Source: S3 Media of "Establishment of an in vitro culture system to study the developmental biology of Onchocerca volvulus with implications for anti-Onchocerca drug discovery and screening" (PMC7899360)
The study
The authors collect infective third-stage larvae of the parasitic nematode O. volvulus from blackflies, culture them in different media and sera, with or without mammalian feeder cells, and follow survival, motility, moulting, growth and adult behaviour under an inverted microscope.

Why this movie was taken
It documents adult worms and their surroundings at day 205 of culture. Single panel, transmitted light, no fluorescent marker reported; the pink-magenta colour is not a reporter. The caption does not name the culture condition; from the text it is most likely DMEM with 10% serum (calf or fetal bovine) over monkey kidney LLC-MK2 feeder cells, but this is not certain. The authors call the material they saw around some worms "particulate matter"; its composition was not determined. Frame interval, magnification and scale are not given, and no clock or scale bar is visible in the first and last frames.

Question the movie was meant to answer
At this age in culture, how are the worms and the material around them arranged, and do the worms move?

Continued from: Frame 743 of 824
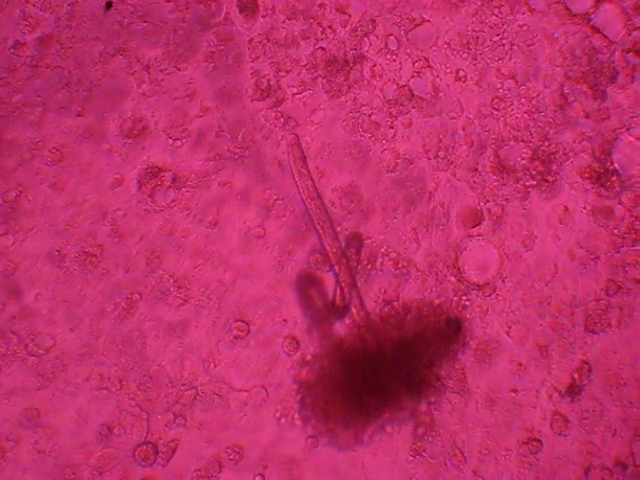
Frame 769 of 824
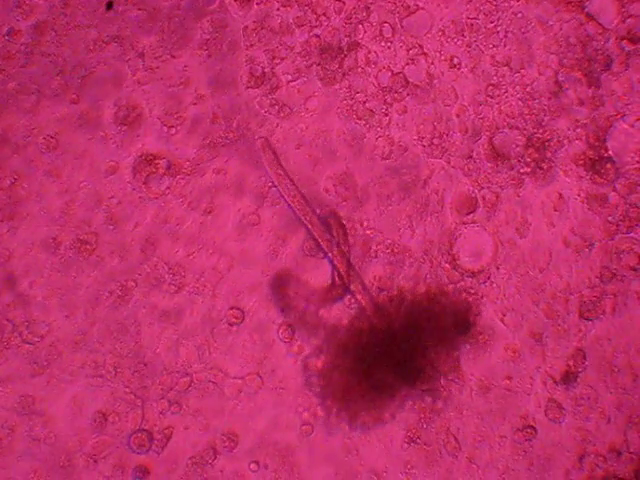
The worm's muscles now open the rolled-over loop while the tangle pivots around the long strand's lower part. For the first half, both ends nearly hold posture. Then the clump moves steadily one way relative to the feeder cells while the strand's tip swings the other, farther from upright. The strand's exposed length barely changes, so it is rotating rather than withdrawing. It turns near its crossing with the hooked end, and the two bodies may brace each other there.

As the clump leaves, the loop moves oppositely and widens into a fainter, broader arch. Its inner-curve muscles are probably relaxing, so internal pressure can unbend the body and push the clump aside, though tilt could add apparent width.

The hooked end's arm sharpens and extends closer alongside the strand, as if rotating and sinking toward the cell layer. The loop's inner limb appears to reach the hook's base, strengthening the case that they are one body, but the strand's own join remains hidden.

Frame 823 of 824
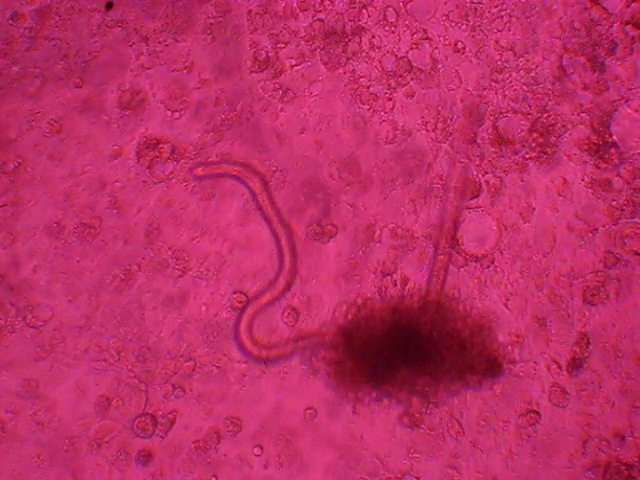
The worm's muscles unfold the tangle, slowly and then in a rapid late release. The loop first widens and sharpens, as if unbending and sinking toward the cell layer, while the hooked end's arm draws back across the long strand. That end then slips free and reaches far from the clump in an S-shaped bend with a blunt tip. Body walls run unbroken from the clump through the former loop to this tip, so hook and loop are one body, as suspected. The gain in reach is mostly stored bending released, with some change in tilt.

As the crossing opens, the strand blurs, probably lifting, and swings past upright to the opposite side. The clump turns with it, so the material stays coupled to the body. Losing the mutual brace may explain the sudden swing.

At day 205, vigorous movement therefore persists despite the coat. Both ends still enter opaque material: one worm suffices, but two remain possible.

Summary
An adult filarial worm is a pressurised tube whose longitudinal muscles shorten on one side to bend it, while internal pressure helps it straighten. Here this system stays active from start to finish, although only frame numbers can time it. At frame 1, S-bent and straight body parts enter a dark clump. By frames 37–163 they straighten, reach and fold back, dragging the deformable clump. Slow phases then alternate with fast moves. One end tightens its hook, rolls up beside the clump near frame 253 without losing its curve, uncurls by 391 and hooks again by 495, while the other stays nearly straight. Beside the hook, a separate coil persists, is veiled by the lobe (305–391) and reappears by 599. After a slow creep, an accelerating pull around frames 665–683 shifts the whole tangle and uncovers the hooked end. A loop then rolls across the long strand (683–743), and the tangle opens by frame 823 into a long S-bend. The feeder cells largely hold their places relative to one another, so muscle, probably with passive recoil, explains the motion. The clump slides along the body at times but mostly travels with it.

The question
The movie answers this partly. Movement is clear: body parts bend, extend and reorient against feeder cells that only drift together, most plainly in frames 1–145, 249–255, 665–683 and 769–823. The arrangement is partly clear: opaque, soft material surrounds folded body, while two largely bare ends project from it (frames 391 and 823). The material follows the worm rather than staying fixed to the cells. The worm number remains unresolved because both ends disappear into the clump; one worm suffices, but two are possible. Neither composition nor speed can be read from these frames, and one tangle cannot represent the whole culture.

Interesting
The material stays around the folded region while both ends are mostly clean (391, 823). Bending may trap debris there and rub it off the ends, or that region may secrete or retain sticky products, perhaps including shed cuticle. Sampled frames of the study's movies from days 214 and 228 show adults without a coat this large, so it does not seem inevitable at this age. The pattern is fairly certain, its cause is not. Stain for DNA, cuticle and serum proteins, and add tracer beads.

The clump travels roughly twenty body widths relative to a large vacuole-like cell between frames 1 and 823, even though the cycle at frames 267–305 brought it back almost to its starting place. Net travel comes largely from the early reshaping and the frame 665–683 pull. Pushing against cells or its own body may provide traction. The displacement is secure, the mechanism a guess. Track worms with and without feeder cells and coat.

One exposed end mostly stays straight and looks tapered (391), while the blunter one hooks repeatedly. They may be head and tail with different muscle control, or ends of two worms. Confidence is low. Identify mouth and tail at high magnification, then measure curvature.

